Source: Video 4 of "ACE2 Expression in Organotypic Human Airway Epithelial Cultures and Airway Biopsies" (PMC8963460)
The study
The authors compare airway cell lines, air-liquid interface cultures and airway organoids with uncultured human bronchial epithelial cells and airway biopsies, looking for a realistic airway model for SARS-CoV-2 research.

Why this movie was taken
It is part of the basic description of the organoids. Normal human bronchial epithelial cells (primary, not a cell line) were embedded in 50% Matrigel and grown in a differentiation medium with growth factors and inhibitors; cultures were kept for 3 weeks. The exact age here is not stated. One organoid is shown in a single panel, by bright-field, with no stain or fluorescent marker and no infection or drug mentioned. The methods give a high-speed camera at 100 frames/s; the printed clock runs from 0.00 to 9.13 sec over 277 frames, about 0.033 s apart. Scale bar 25 µm.

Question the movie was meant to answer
Is there any motion at the surface of the organoid or inside it over these seconds, and if so, where and of what kind?

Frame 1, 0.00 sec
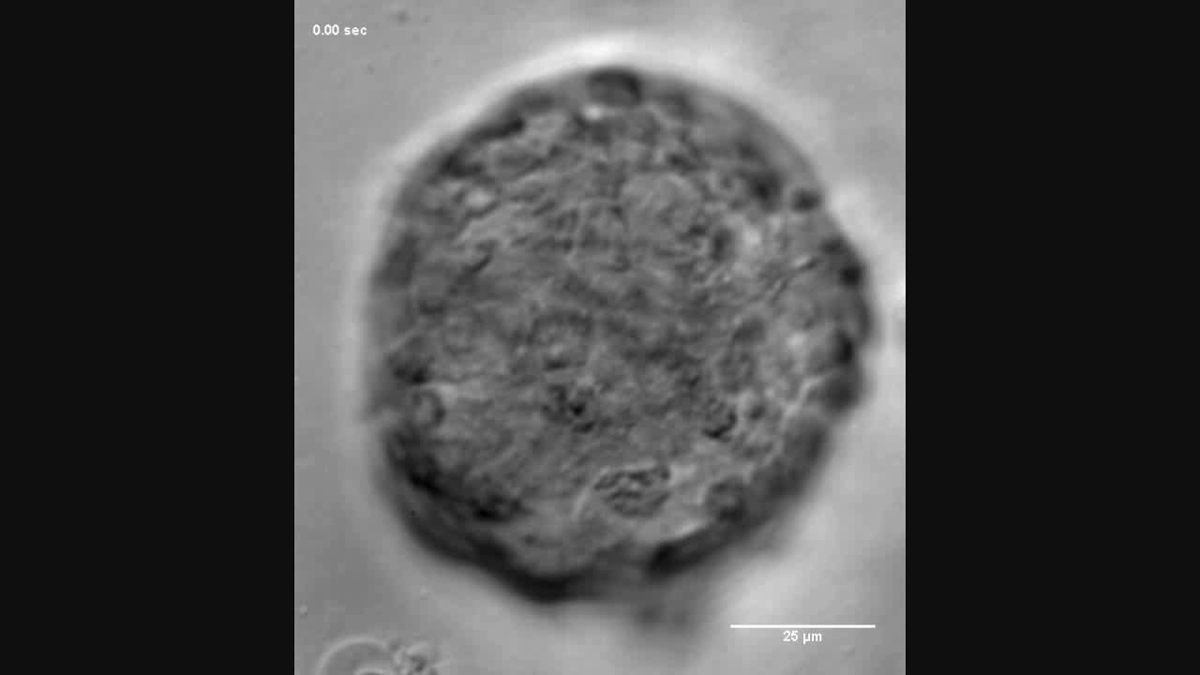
Bronchial epithelial cells have assembled into a compact organoid about 90 µm across, embedded in Matrigel. In airway epithelium generally, basal cells give rise to secretory cells, which release mucins, and to multiciliated cells, whose apical cilia are driven by axonemal dynein at roughly 5–15 beats per second to move mucus. In undiluted Matrigel, airway organoids usually turn the apical side inward, so cilia face a lumen; in a diluted gel many instead carry cilia on the outside [PMC9089294]. This organoid grew in 50% Matrigel, so either polarity is possible. The recording asks whether either surface moves: at about 0.033 s per frame it can reveal beating, though faster beats would be sampled too sparsely to time reliably.

At the start, the organoid is an intact, rounded body with a continuous cellular rim, slightly lobed where individual cells probably bulge. No wide, clear lumen is evident. The edge is blurred while the central texture is crisp, so the focus probably lies nearer the upper or lower face than the equator, and the textured centre may be cells seen face-on rather than luminal contents. Several rounded granular bodies, including one about 12 µm long near the lower rim, could be granule-rich cells or debris. No cilia can be identified on the outer edge, where they would be out of focus, and one unstained still cannot say whether any beat.

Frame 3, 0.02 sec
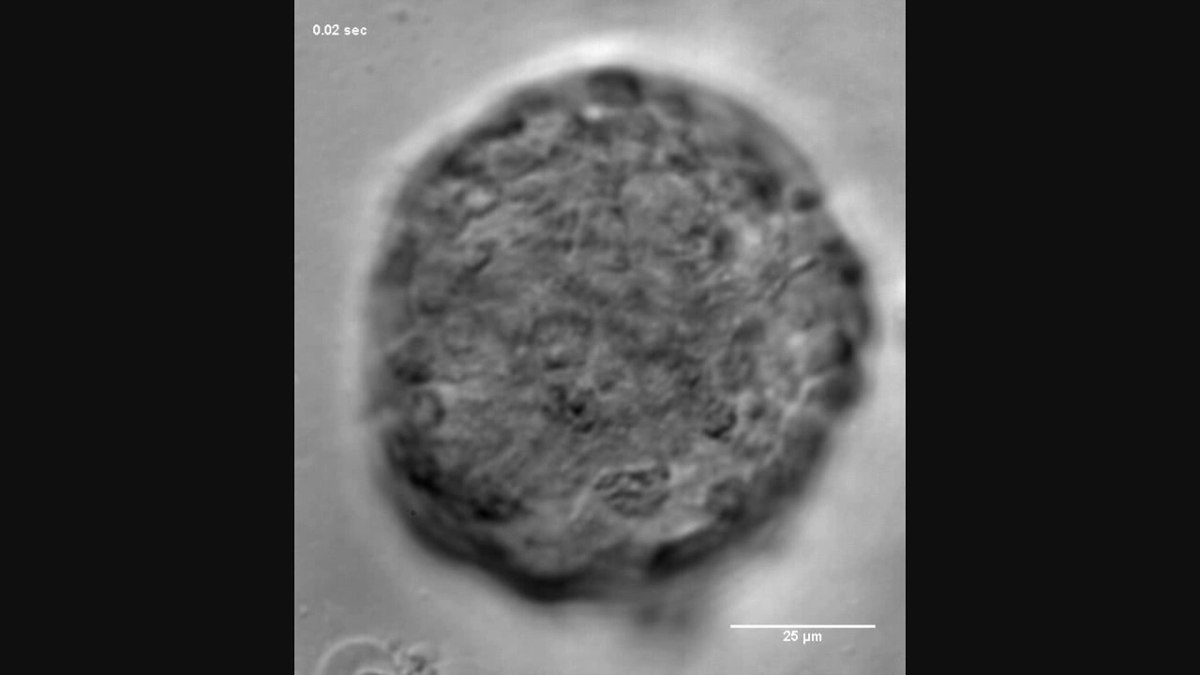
The organoid holds its shape over these 20 milliseconds: the cells of the rim, the lobes where they bulge, and the granular bodies all keep their positions. Within that still frame, fine texture is already shifting slightly in several small patches, including the streaks inward of the lobed rim and two areas near the centre. Between 0.01 and 0.02 sec these patches change two to four times more than the quiet cells around them, so the difference is not only image sharpness. Cilia or the fluid and mucus they stir could do this, but one small step cannot show beating.

A cilium beating 5–15 times per second would complete only about a tenth to a third of a cycle in this time, while cell crawling or shape change would take far longer. The clock advances about 0.01 s per frame here, fine enough to follow individual beats. No cilia can be seen sweeping along the blurred outer edge.

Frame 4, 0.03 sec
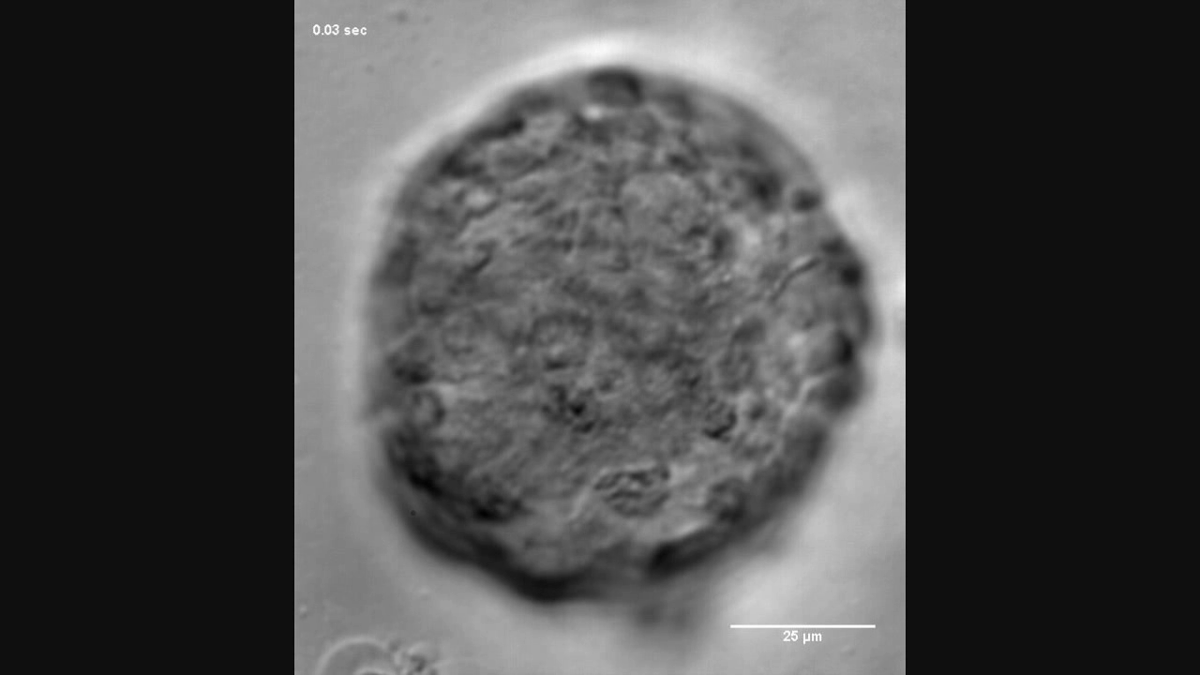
The organoid's cells keep their arrangement over this hundredth of a second: the rim, its lobes and the granular bodies all stay where they were, so neither the whole organoid nor its large contents are being displaced. The clearest local change lies just within the rim on the lobed side, where a pair of fine, nearly parallel lines now reads more as a single, slightly bent line, roughly 10 µm long. The bright specks inward of it and patches near the centre and just inside the lower rim change by a similar amount, about two to five times more than the still cells, so the activity is not confined to one place.

Cilia changing posture could explain this; a cilium beating 5–15 times per second would pass through about 5–15% of its cycle in this time. The line is somewhat long for one airway cilium, usually about 6–7 µm, so it could also be a tuft seen edge-on, a mucus strand or a boundary between cells. A return to the earlier shape, repeated rhythmically, would favour cilia. No beating can be made out at the outer edge, which is out of focus.

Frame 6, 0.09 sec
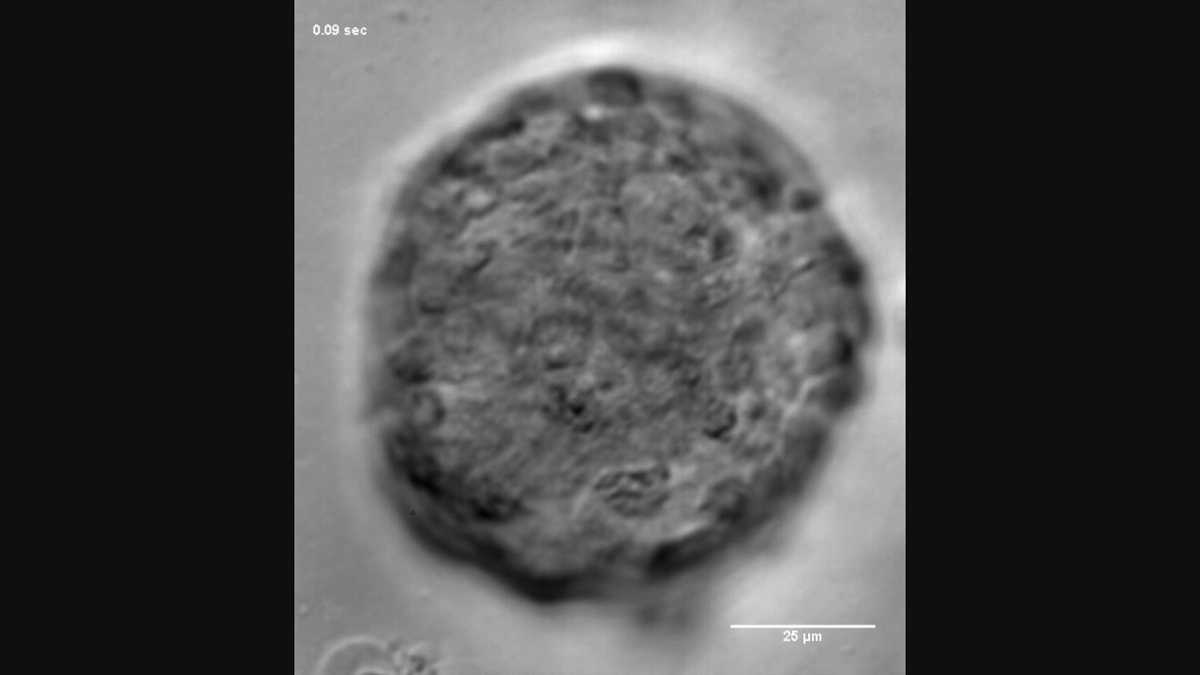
Thin structures are changing posture in several patches of the organoid at once, while the cells between them stay still. Just within the lobed rim, the bent line, bold at first, thins and becomes fainter by 0.09 sec, and the fine bright and dark streaks inward of it are rearranged. Patches near the centre, inside the lower rim and on the side opposite the lobes also change several-fold more than the quiet tissue. The rim cells and large granular bodies hold their positions, so neither drift nor a focus change of the whole organoid explains this.

Change this local, within 60 milliseconds, is far too quick for cell crawling and suits motile cilia, probably bending in and out of the focal plane. Several separate patches would fit several multiciliated cells scattered through the epithelium. A mucus strand shaken by nearby cilia would look similar. No full return to an earlier shape is visible, so rhythm remains unproven. Part of the blurred lower edge also flickers faintly, so the outer surface cannot be called still.

The clock now advances about 0.03 s per frame, so beats near 15 per second would be barely sampled.

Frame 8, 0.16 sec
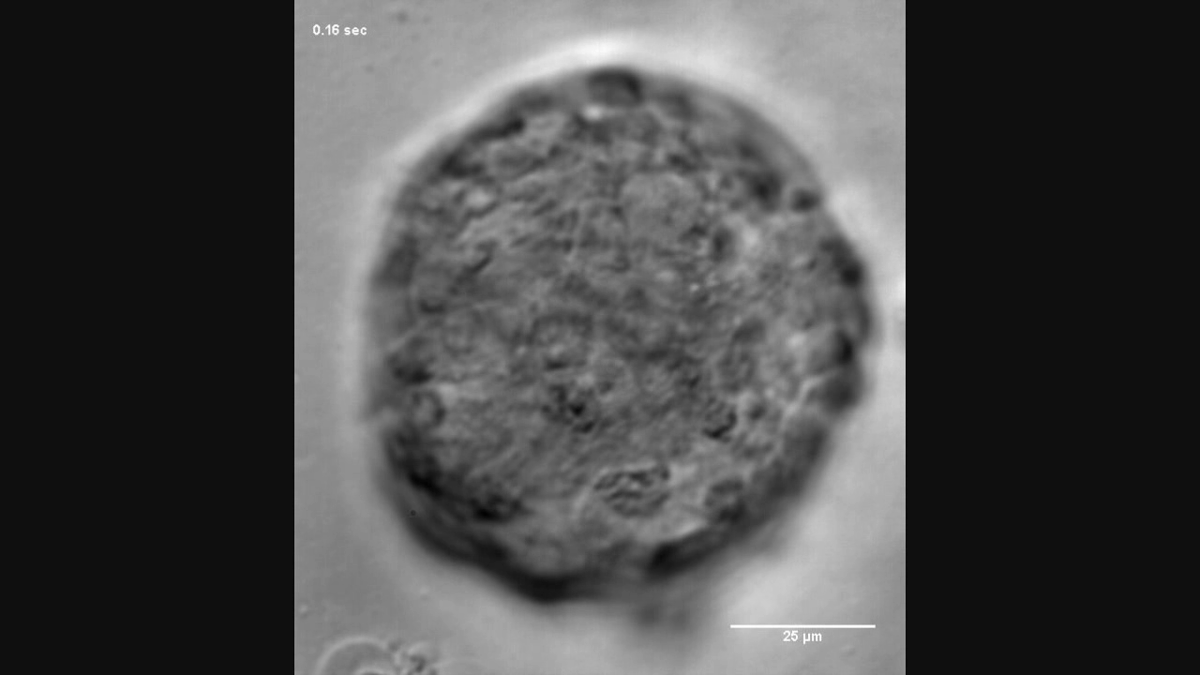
The motion continues in many patches of the organoid, most clearly just within the rim on the lobed side. The line segments there shorten by 0.12 sec and have almost vanished by 0.16 sec. About 15 µm further inward, the fine streaks give way to a short row of bright specks. A patch just inside the lower rim changes just as strongly, and others near the centre do so more weakly. The neighbouring rim cells and the granular bodies stay in place and equally sharp, so the thin structures themselves are probably moving out of the focal plane.

Cilia remain the likeliest cause, and the specks could be ciliary tips or tufts seen nearly end-on, though small mucus granules carried by the fluid would look alike. These 70 milliseconds span about a third to a full cycle at 5–15 beats per second. The line has faded since 0.03 sec without a seen return, which fits a slow beat, a fast one sampled sparsely, or a strand drifting away. Whether the cilia stand on the outer face or line a cavity cannot be told from this view; no individual cilia are resolved at the blurred edge.

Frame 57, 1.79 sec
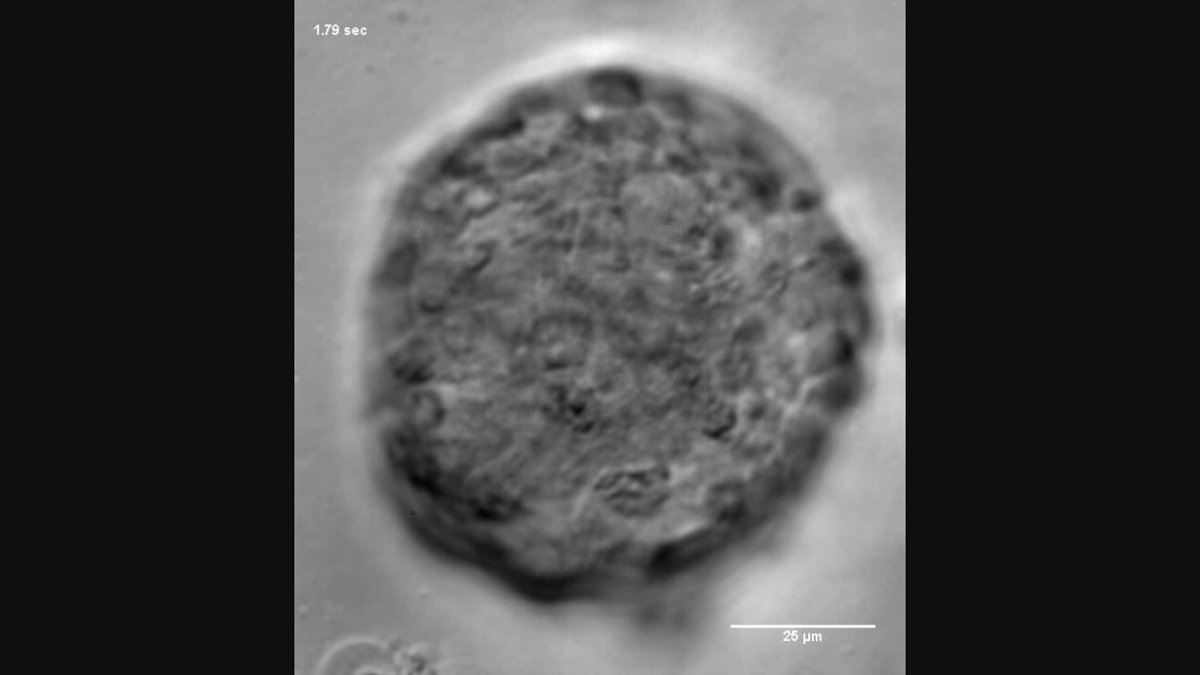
Thin structures are moving back and forth in at least eight separate patches across the organoid, which makes beating cilia on several multiciliated cells the strongest explanation. The patches lie just within the lobed rim and inward of it, near the centre, inside the lower rim and on the side opposite the lobes. In the lobed patch the line is clear until 1.62 sec, almost gone by 1.66–1.69 sec, and back as short segments by 1.76–1.79 sec. This return argues against a strand drifting away, though mucus tethered to beating cilia could still swing like this.

Each patch keeps its own pace over these 1.6 seconds: about 3.7 beats per second for the line, 5 for the streaks just inward of it, and about 4–4.5 near the centre and lower rim. These rates are below the roughly 9 per second reported in other bronchial organoids [PMC11806626]. Part of the blurred lower edge flickers at about 6.5 per second, probably cilia beating outside the focal plane. Sister organoids of this study carry cilia on the outer face, so these patches may be outer cilia seen face-on rather than cilia in a lumen. The rim cells and granular bodies keep their places, so the beating does not turn the organoid.

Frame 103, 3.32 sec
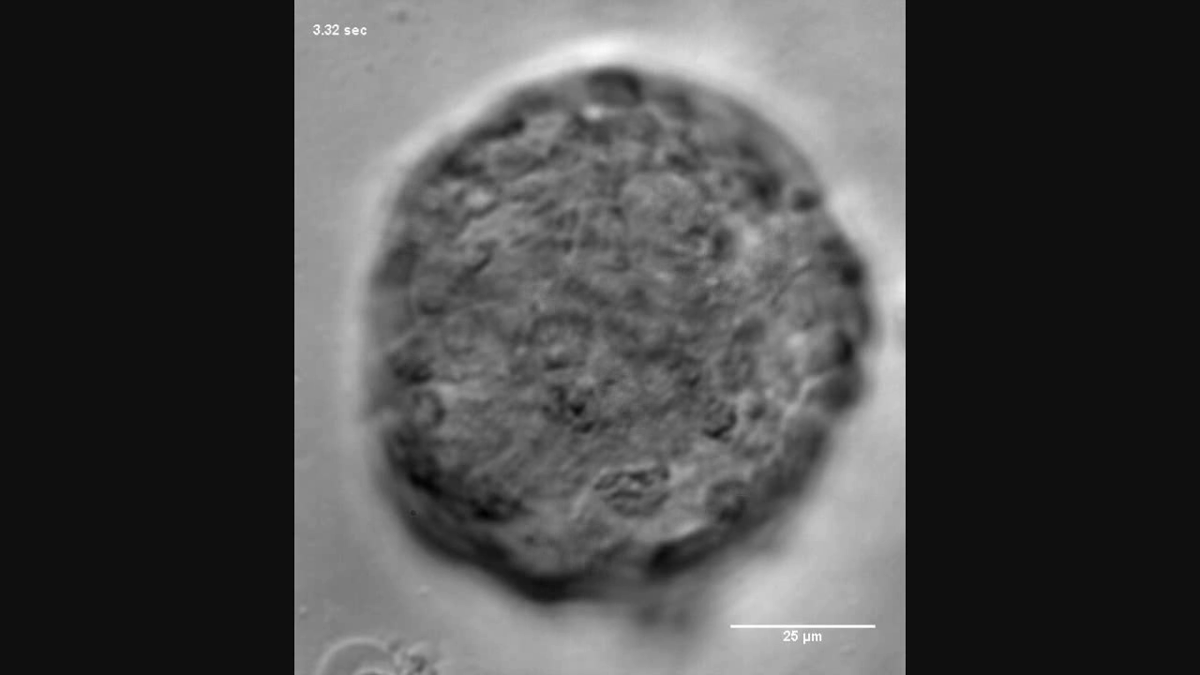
The cilia-like patches are all still in motion after another 1.5 seconds, so the activity is sustained rather than a brief twitch, as expected of cilia whose dynein motors are continuously supplied with ATP. Just within the lobed rim, the fine structures keep reforming in the same small area: dark lines radiate from one spot at 3.09–3.16 sec, short bright streaks stand out just inward by about 3.19–3.22 sec, and a slanted line is present at 3.32 sec. The line repeats about 3.6 times per second and the neighbouring streaks about 5 times, so these are probably two tufts, each with its own rhythm, rather than one stroke passing through successive shapes.

The patches near the centre and inside the lower rim continue at about 4 and 4.5 per second. The rim cells and large granular bodies remain in place, so the beating has no visible bulk transport to show for it; the gel would probably hold the organoid still even if cilia pushed on its outside. Tethered mucus moving with the cilia may contribute to the pattern. Along part of the blurred lower edge the flicker persists at nearly 7 per second.

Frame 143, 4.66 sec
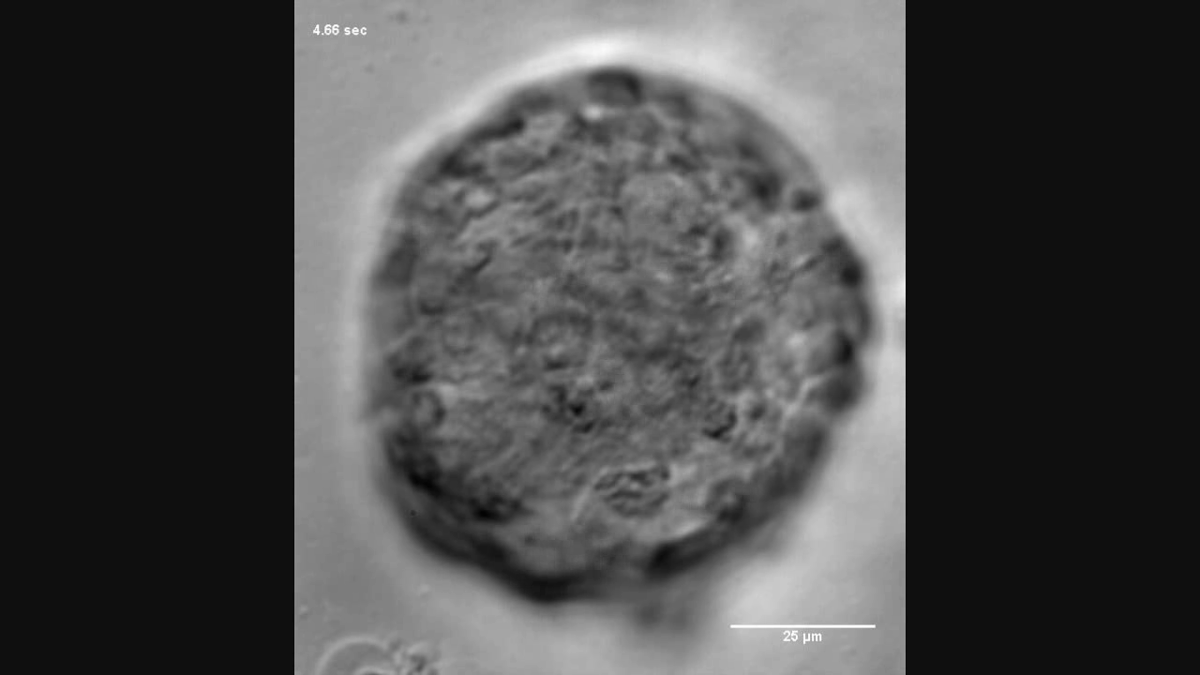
One ciliated patch falters while the rest carry on: just inside the lower rim, beside the elongated granular body, the beat of about 4.5 per second drops to roughly half its strength at about 3.5–4.0 sec, then recovers at a similar rate. The other patches keep nearly their usual vigour, so a change of illumination or a focus shift of the whole organoid does not explain it. The cilia there could have lost coordination, paused, or swung out of the focal plane; nothing here separates these.

Just within the lobed rim the motion is steady. Short bright streaks stand out on the inward side at about 4.49–4.56 sec, a slanted dark line sharpens nearer the rim by 4.63 sec, and it breaks into fainter segments by 4.66 sec. Streaks also preceded the slanted line around 3.2–3.3 sec, but the two keep different rhythms, about 5 and 3.5 per second, so their order is probably coincidence rather than two stages of one stroke.

The rim cells and granular bodies have not shifted, so no net transport is visible. The faint fast flicker along the lower edge continues.

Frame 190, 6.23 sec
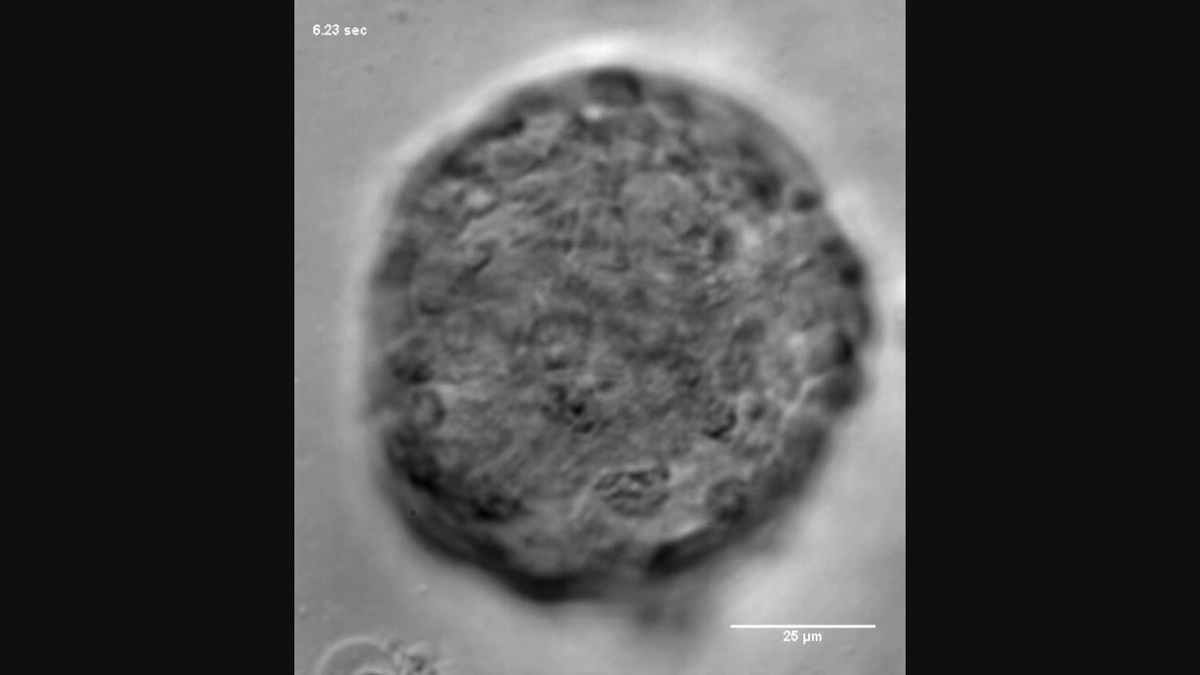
The cilia-like structures are still beating in every active patch 1.6 seconds later, and the organoid is otherwise unchanged. In the patch just within the lobed rim, one round can be followed: the line is faint at 5.99 sec, dark spots radiate from one point at 6.03 sec, a slanted line forms by 6.09 sec, it is boldest near 6.16 sec, begins to break up at about 6.19 sec and has almost gone by 6.23 sec. The return to a faint line after about 0.24 seconds favours a ciliary stroke over randomly jostled mucus, though mucus tethered to cilia could follow it.

Averaged over the interval, this patch beats about 3.5 times per second, while the streaks just inward of it run at about 5 and the lower patch has resumed its regular 4.4. Neighbouring ciliated cells are therefore probably beating independently. Only beats near 25 per second or faster could look this slow at the present frame spacing, beyond the usual airway range. Cool recording conditions might explain the low rates, since human airway cilia beat more slowly in the cold [PMC4324059], but the temperature is not given. The rim cells and granular bodies have not been displaced, and the blurred lower edge keeps flickering at about 6.5 per second.

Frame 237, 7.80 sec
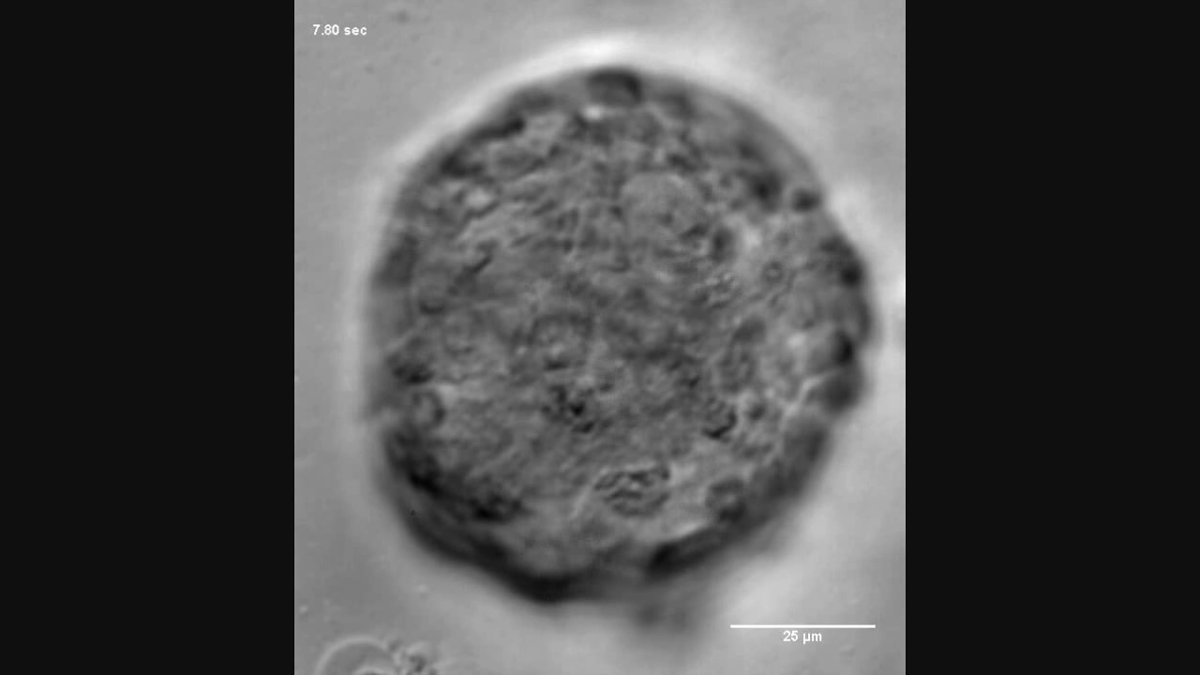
The cilia-like patches are still beating 1.6 seconds later, while the organoid around them keeps the same form. In the patch just within the lobed rim the stroke is not uniform. Dark lines radiate from one spot at about 7.56 sec, a slanted line lies nearer the rim, and the radiating pattern is back by 7.70 sec. By 7.76–7.80 sec it has become a small ring about 3–4 µm across.

The ring could be a ciliary tuft seen nearly end-on, or a mucus granule or bit of debris pushed through the focal plane. A tuft pointing toward or away from the viewer would suit a ciliated cell seen face-on. The radiating form returned after only about 0.13 seconds, yet this area averages about 3.3–3.8 beats per second over the interval, so the quick return is probably a shape passed twice within one stroke, or overlapping cilia slightly out of phase. The streaks just inward keep their own faster rhythm of about 5 per second.

The rim cells and granular bodies show no net displacement. The flicker along part of the lower edge persists at about 6.6 per second, so motion is not limited to the area inside the outline.

